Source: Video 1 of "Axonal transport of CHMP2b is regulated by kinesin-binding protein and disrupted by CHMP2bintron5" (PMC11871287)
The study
The authors use live imaging of cultured rat hippocampal neurons to study how CHMP2b, an ESCRT-III protein involved in forming multivesicular bodies for endolysosomal protein degradation, is transported along axons. They also ask whether neuronal activity, a dementia-linked CHMP2b mutation or a motor-regulating protein affects it.

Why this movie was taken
It is the control for a comparison with neurons treated to increase firing. Neurons at 14 days in vitro express wild-type CHMP2b tagged with EGFP (label: GFP-CHMP2b) and were treated for 2 h with the vehicle DMSO. Single greyscale panel; bright signal is EGFP-CHMP2b. Spinning-disk confocal, 60x objective; axons were chosen by location and shape, about 100–300 µm from the cell body. One frame every 4 s for 4 min; clock in min:s (00:00 to 04:00). No scale bar in the frames shown, and the direction of the cell body is not marked.

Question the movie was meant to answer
Does EGFP-CHMP2b signal move along axons under control conditions, and if so how much, how far and in which directions?

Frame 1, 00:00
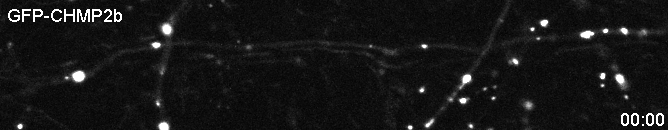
These hippocampal axons are long supply lines on which proteins from presynaptic sites must be sorted for degradation, often far from the cell body, where most degradative lysosomes lie. CHMP2b is one of the ESCRT-III subunits that in other cells wait in the cytosol, assemble on endosomal membranes to help bud cargo vesicles inward, forming multivesicular bodies, and are then recycled by the ATPase VPS4. Axonal microtubules have their plus ends pointing away from the soma, so kinesins generally carry organelles outward and dynein carries them back. The movie asks how much CHMP2b makes such journeys at baseline firing, with DMSO as the vehicle control.

At the start, EGFP-CHMP2b is split between a faint pool that traces the thin, crossing axons and intense puncta strung along them. The dim pool is probably soluble protein; the puncta probably mark CHMP2b concentrated on endosomes, with the largest perhaps being organelle clusters, filled boutons or overexpression-driven accumulations. Long stretches of the central axons carry few puncta, so a travelling one should stand out there. Puncta without an obvious axon, as in the close-up, may sit in neurites too dim to see. One frame cannot separate moving from parked carriers, and outward cannot be told from inward because the soma's direction is unmarked.

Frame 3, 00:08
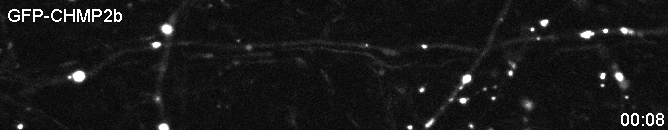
CHMP2b is already being carried along some neurites within 8 s, while most of it stays parked. The clearest case lies beyond the oblique axon: a compact bright punctum shifts slightly by 00:04, then by 00:08 has pulled clear of a dimmer spot left behind. A motor probably drew one carrier out of a cluster, although two separate endosomes parting, or one membrane dividing, would look the same. This supports a dim neurite running there.

On the axon with the row of puncta, a faint spot closes on its bright neighbour in lengthening steps and nearly merges with it; contact alone does not show fusion. On the central axon, a faint punctum near the bend moves steadily away from the oblique axon, while a brighter one nearer the oblique axon stays parked. On the steep axon at the other end, one faint spot is lost and the one below shifts and dims, too ambiguous to track.

Most of the largest accumulations hold position, as expected of anchored or clustered material. One on a blurred neurite beside the row axon shifts slightly, so even large clusters are not wholly rigid. Outward and inward still cannot be told apart.

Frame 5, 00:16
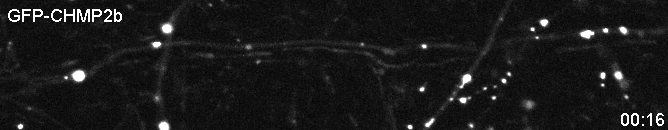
CHMP2b carriers are now moving as a pair. Beyond the oblique axon, the bright punctum keeps going and a second, dimmer one follows it, both heading the same way in nearly equal steps at 00:12 and 00:16. Part of the material left behind at 00:08 became this follower, while a faint remnant stayed put. Shared direction and pace suggest two endosomes driven by the same type of motor on one microtubule track, though a physical tether is possible. The follower also looks brighter and more compact, more likely from coming into focus or separating from overlapping material than from recruiting CHMP2b.

On the row axon, the spot that reached its bright neighbour can no longer be told apart from it; the neighbour only looks larger, so the carrier may be passing it or joining it. On a neurite beside the central axon, a punctum comes into view and makes the longest single step so far at 00:12, in the direction opposite to the central axon's faint punctum, though its starting point is uncertain. Small puncta beside two large, stationary accumulations step slightly outward, hinting at separable carriers. Most bright puncta remain parked.

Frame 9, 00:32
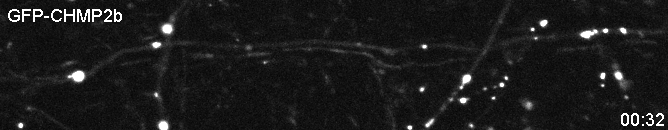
A CHMP2b carrier makes the clearest directed run so far, along the axon with the row of puncta. By 00:20 it emerges on the far side of the bright punctum that a faint spot had reached at 00:08, so it is probably the same carrier after passing its first obstacle. It crosses the open stretch at 00:24, overlaps the next punctum at 00:28, making that one look enlarged, and by 00:32 sits beyond it, touching the large cluster. The steady direction and lengthening steps fit motor-driven travel rather than diffusion. Both passed puncta stay put, so the track is probably open past parked organelles. An exchange of identity during either overlap, or a new carrier leaving the cluster, remains possible, and contact with the cluster does not show fusion.

The pair beyond the oblique axon now only creeps onward, keeping its order, as if pausing. Beneath the central axon, a faint punctum jumps forward and then slips back slightly, while the central axon's own faint punctum slows, still moving the opposite way. The small puncta beside the accumulations go back and forth, so their outward steps at 00:16 were probably local jitter. Most CHMP2b stays parked.

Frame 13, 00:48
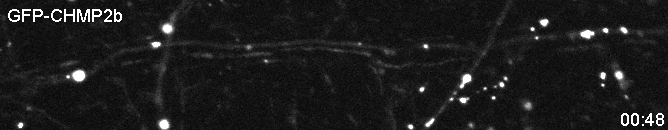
A CHMP2b carrier probably passes through the large cluster on the axon with the row of puncta rather than stopping there. The carrier that touched the cluster at 00:32 is absorbed into its outline at 00:36. The cluster then bulges on its far side at 00:40, and by 00:44–00:48 a faint, blurred signal moves away from it in the carrier's original direction. A motor could be carrying one endosome past parked organelles, with its dimness due to leaving the focal plane. Alternatively, the arrival merged with the cluster and different or less concentrated CHMP2b came out.

On the steep axon, a punctum that had climbed to where a thin side process meets the axon holds there from 00:32 to 00:44. By 00:48 it is only a diffuse patch slightly nearer the lower accumulation. It probably moved off and out of focus, though CHMP2b release from its membrane cannot be excluded.

The pair beyond the oblique axon has now essentially stopped, so these runs alternate with pauses. On the central axon, the faint punctum has come to a halt, and the brighter one nearer the oblique axon begins to edge toward that crossing. Most large accumulations stay parked.

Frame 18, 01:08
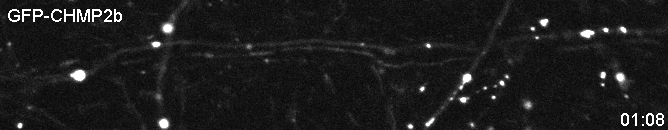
CHMP2b transport is now mostly slow, local and reversible. One large accumulation on the blurred neurite beside the row axon had shifted slightly in the first 16 s and then held still until 01:00. By 01:04–01:08 it steps back most of the way to where it began. Its neighbours keep their places, so this is not stage drift. A motor may have tugged the cluster, a tether may have pulled it back, or its contents may have rearranged.

The blurred signal beyond the row axon's large cluster persists and drifts slowly onward, so that carrier is probably still travelling out of focus.

On the steep axon, a faint spot appears near the lower accumulation at 00:52 and 01:00, then one lies farther up at 01:04–01:08, near the site held earlier. One carrier shuttling between the two sites would explain this, as would separate carriers moving in and out of focus; either weakens the idea that CHMP2b was released.

On the central axon, the faint punctum slips back a little and stops, while the brighter one creeps toward the oblique axon. The pair beyond the oblique axon also slips back slightly, the follower more than its leader, as if both had lost forward drive.

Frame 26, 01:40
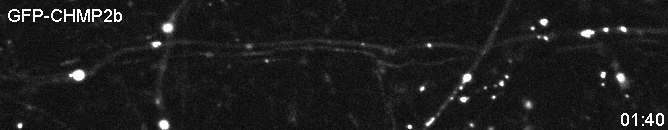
A CHMP2b carrier now arrives on the axon with the row of puncta, beyond the large cluster. The blurred signal that had been drifting away from the cluster shifts forward after 01:20 and brightens between 01:24 and 01:28. By 01:32 a compact, bright punctum lies close to a parked one and remains beside it at 01:40. This is probably the carrier that left the cluster at 00:48, coming back into focus, so its gain in brightness need not mean CHMP2b recruitment. The nearly continuous track strengthens the pass-through reading. Both puncta then shift slightly back while staying separate, so docking or a shared tether is possible, but fusion is not shown.

On the steep axon, a spot climbs from near the lower accumulation at 01:16 to the upper site at 01:32, then heads back down and dims by 01:40. The repeated round trip favours a shuttling carrier over CHMP2b release. On the oblique axon, a faint punctum slides toward the large accumulation until 01:32. A small bulge on the large accumulation at the far end of the central axon may be a separable carrier, though none escapes. The pair beyond the oblique axon remains paused.

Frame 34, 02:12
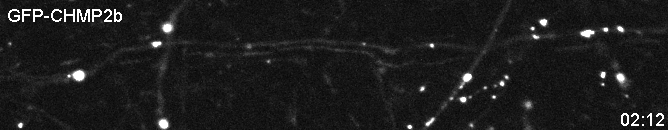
A CHMP2b carrier resumes its run after a pause and passes a parked organelle. The bright punctum that arrived beyond the large cluster sits beside its dimmer neighbour until 01:56, even edging back slightly. By 02:00 it is moving again in its earlier direction, it overlaps the dim punctum at 02:04–02:08, and at 02:12 the bright spot lies on the far side with the dim one trailing. Because the two signals keep their contrast in brightness, passing is likelier than fusion, although brief merging and re-separation is possible. The pause therefore was not lasting docking. Probably motors re-engaged or a tether let go, and the run supports net directed transport along this axon.

The central axon's bright punctum still creeps toward the oblique axon, while the faint one near the bend has hardly moved. The bulge beside the large accumulation at that axon's far end is again a distinct small punctum, as at the start, so it is probably a separate organelle jittering against the accumulation. The steep axon's spot fades from 01:44 and does not return, and most other CHMP2b stays parked, including the pair beyond the oblique axon.

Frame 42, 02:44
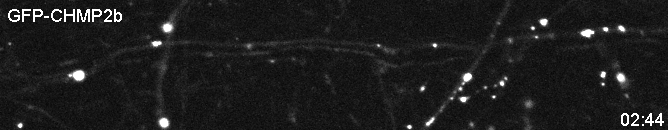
A CHMP2b carrier breaks fully clear of the organelle it was passing and completes a run along the axon with the row of puncta. The two are resolved at 02:16, and by 02:24 there is a clear gap between them: the bright carrier continues in its original direction while the dim one stays almost still. This favours passing over lasting fusion, and implies that only one of the two had an engaged motor. The carrier is fastest at 02:24–02:28, then slows and has nearly halted by 02:40–02:44, another run ending in a pause. It dims and broadens as it goes, probably because the axon dips out of focus, though partial CHMP2b loss cannot be ruled out.

Two faint carriers now reverse. On the central axon, the faint punctum that first moved away from the oblique axon runs back toward its brighter neighbour and the bend. On the oblique axon, the one that slid toward the large accumulation climbs away again, leaving behind a faint spot that appeared beside it at 02:20. Since axonal microtubules normally share one orientation, a reversing carrier probably switches between kinesin and dynein, although outward and inward stay unassigned. Most CHMP2b remains parked.

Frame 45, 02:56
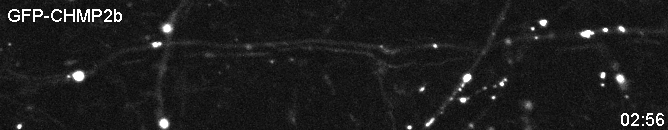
The CHMP2b carrier on the axon with the row of puncta has paused without becoming fixed. It probably slips back and then moves on again: the blurred spot at 02:44 gives way to a compact, brighter one slightly nearer the large cluster at 02:48. By 02:56 this has moved forward, just past the 02:44 position, and dimmed. A brief backward pull by an opposing motor or a recoiling tether would explain this, as would a second carrier arriving in focus while the first faded. Because brightness rises and falls so fast, the earlier dimming looks more like focus change than CHMP2b loss.

The small punctum beside the accumulation at the central axon's far end is now separated by a narrow gap, supporting a distinct organelle, though it goes no farther. The central axon's spot near its bend creeps onward, and the faint punctum on the oblique axon edges farther up while the one below stays put. The other large accumulations remain parked, so directed runs remain a minority.

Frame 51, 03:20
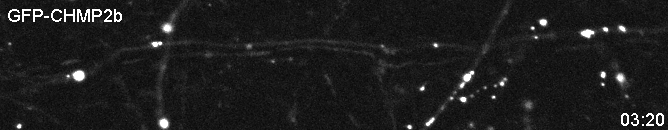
CHMP2b carriers are active on two axons. On the oblique axon, the large accumulation probably lets out a carrier. It bulges along the axon at 03:08–03:12, and a distinct punctum is visible on that side from 03:16. On the opposite side, two small puncta draw together by 03:00 and look like one elongated spot by 03:04. That spot keeps about the brightness of the two while the new punctum emerges, so they probably overlap rather than one having passed through the accumulation, although hidden exchange cannot be excluded. The emerged punctum pauses alongside, and the accumulation itself stays put. The accumulation may have held a separable endosome, or one lying over it may have slid clear.

The row axon's carrier resumes its original direction, though blurred. It reaches the oblique axon by about 03:12–03:16, then seems to slow, although overlap hides its path. Its continued travel while dim supports focus change over CHMP2b loss.

On the beaded neurite beside the oblique axon, a small side punctum leaves a bright spot at 03:20. It has stepped out and back before, so this is not yet a run. Most other CHMP2b stays parked.

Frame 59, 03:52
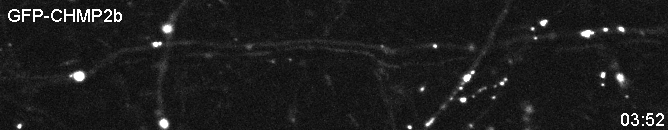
On the beaded neurite beside the oblique axon, small CHMP2b carriers shuttle between parked organelles. The side punctum seen at 03:20 was not yet a run: it is back against its bright neighbour by 03:24. From 03:32, dim signal spreads into the gap beyond, and by 03:48 one punctum is well ahead. At 03:52 it is a short streak touching the next, stationary bead, and a second small punctum trails behind it. Motors probably re-engaged after the reversal, though several similar carriers could be exchanging places. Stretching suggests a tubular endosome or movement during exposure.

The row axon's carrier has probably crossed the oblique axon: a blurred spot appears just past it by 03:32, in line with its route, then stays put. The row axon seems to continue there into the central axon, so both may be one axon.

Beside the large accumulation on the oblique axon, the two overlapped puncta separate again from 03:28: a bright one slides away and a faint one is left behind. Their reappearance supports overlap rather than fusion, and fits the punctum on the opposite side having come from the accumulation itself. Most other CHMP2b stays parked.

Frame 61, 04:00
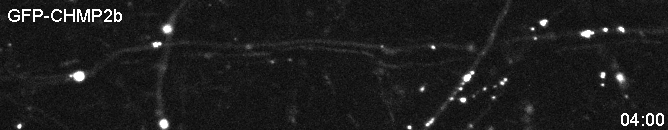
On the beaded neurite, the travelling CHMP2b carrier probably joins the bead it had reached. The streak of 03:52 is still there at 03:56, now as two lobes, so movement during exposure does not explain it well. By 04:00 a single compact, brighter punctum sits at the site of the leading lobe. A carrier closing on a parked endosome or a tubular endosome shortening would look alike; overlap does not show fusion.

On the oblique axon, the punctum that slid away from the accumulation has stopped, and the one on its other side stays docked. The central axon's bright punctum, which had crept toward the oblique axon, slips back a little toward the bend, another reversal.

The control thus ends with most bright CHMP2b parked and a minority making short, interrupted runs in both directions, with one long stop-and-go journey on the row axon. That fits motor-driven endosomes that often pause, reverse or tether, and gives a low-mobility baseline for the increased-firing comparison. Without the soma's direction or a scale, outward and inward transport and run lengths remain unassigned.

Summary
Neurons must send synaptic proteins for degradation along axons. ESCRT-III subunits such as CHMP2b are known from other cells to help endosomes package this cargo. Here EGFP-CHMP2b forms a dim axonal pool, probably soluble, plus bright puncta that probably mark endosomes.

Most bright puncta stay parked for 4 min while a minority run, stop and restart. On the row axon, what is probably one carrier makes a stop-and-go journey of about a quarter of the field's width. It reaches a bright punctum at 00:08, emerges beyond it at 00:20, passes a second at 00:28–00:32 and the large cluster at 00:36–00:48. It drifts on out of focus, pauses beside a parked punctum from 01:32, passes it at 02:00–02:24 and has crossed the oblique axon by 03:32. Beyond the oblique axon, two carriers leave as a pair by 00:16, pause by 00:48 and slip slightly back. Other carriers reverse: the central axon's faint punctum moves away from the oblique axon until about 00:40 and runs back at 02:12–02:56, and one on the steep axon shuttles between two sites until 01:40. Microtubule motors working against each other, tethers or obstacles would explain this pattern.

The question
Partly answered. EGFP-CHMP2b signal does move along control axons, most clearly at 00:04–00:16, 00:16–00:32 and 02:00–02:28. Only a few puncta make sustained runs; most bright ones are stationary or jitter, and frames 00:00 and 04:00 show most large accumulations in nearly the same places. Carriers move both ways: the row carrier heads toward the central axon, while the central bright punctum creeps the opposite way until about 02:56, and the two axons look continuous. Outward and inward cannot be assigned without the soma's direction. Distances stay relative without a scale, from tiny steps to the row carrier's passage of four parked structures. The largest puncta are saturated, so CHMP2b gain or loss there cannot be read. One vehicle-treated field cannot show an effect of activity. In similar neurons, puncta of the ESCRT-0 protein Hrs also move outward, inward and back and forth, and firing raises their motility (PMC9152131).

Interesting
1. A moving carrier passes parked CHMP2b puncta (00:20–00:32, 02:00–02:24). Parked organelles may not block the track, and only some may have engaged motors. Moderately sure, because overlap could hide exchange. Photoactivating one carrier, with faster imaging and a microtubule label, would test it.

2. Large accumulations carry small satellites. One beside the far-end accumulation hops back and forth without leaving: distinct at 00:00, merged at 01:12–01:20, separate by 02:00. Another emerges from the oblique axon's accumulation at 03:08–03:16 while the signal on its opposite side barely changes. Accumulations may be depots that hold and release endosomes, or overexpression aggregates. Low confidence. Tagging endogenous CHMP2b, with endosomal and presynaptic markers and correlative electron microscopy, could distinguish these.

3. Single carriers reverse, and two carriers leave one site at a nearly constant spacing (00:12–00:16), then slow together. Reversal on an axon with uniformly oriented microtubules suggests kinesin and dynein on one endosome; the pair may share a track, a tether or a local stop signal. Moderately sure of the movements, unsure of the cause. Tracking many carriers while acutely blocking one motor class, with local laser cutting, would test it.

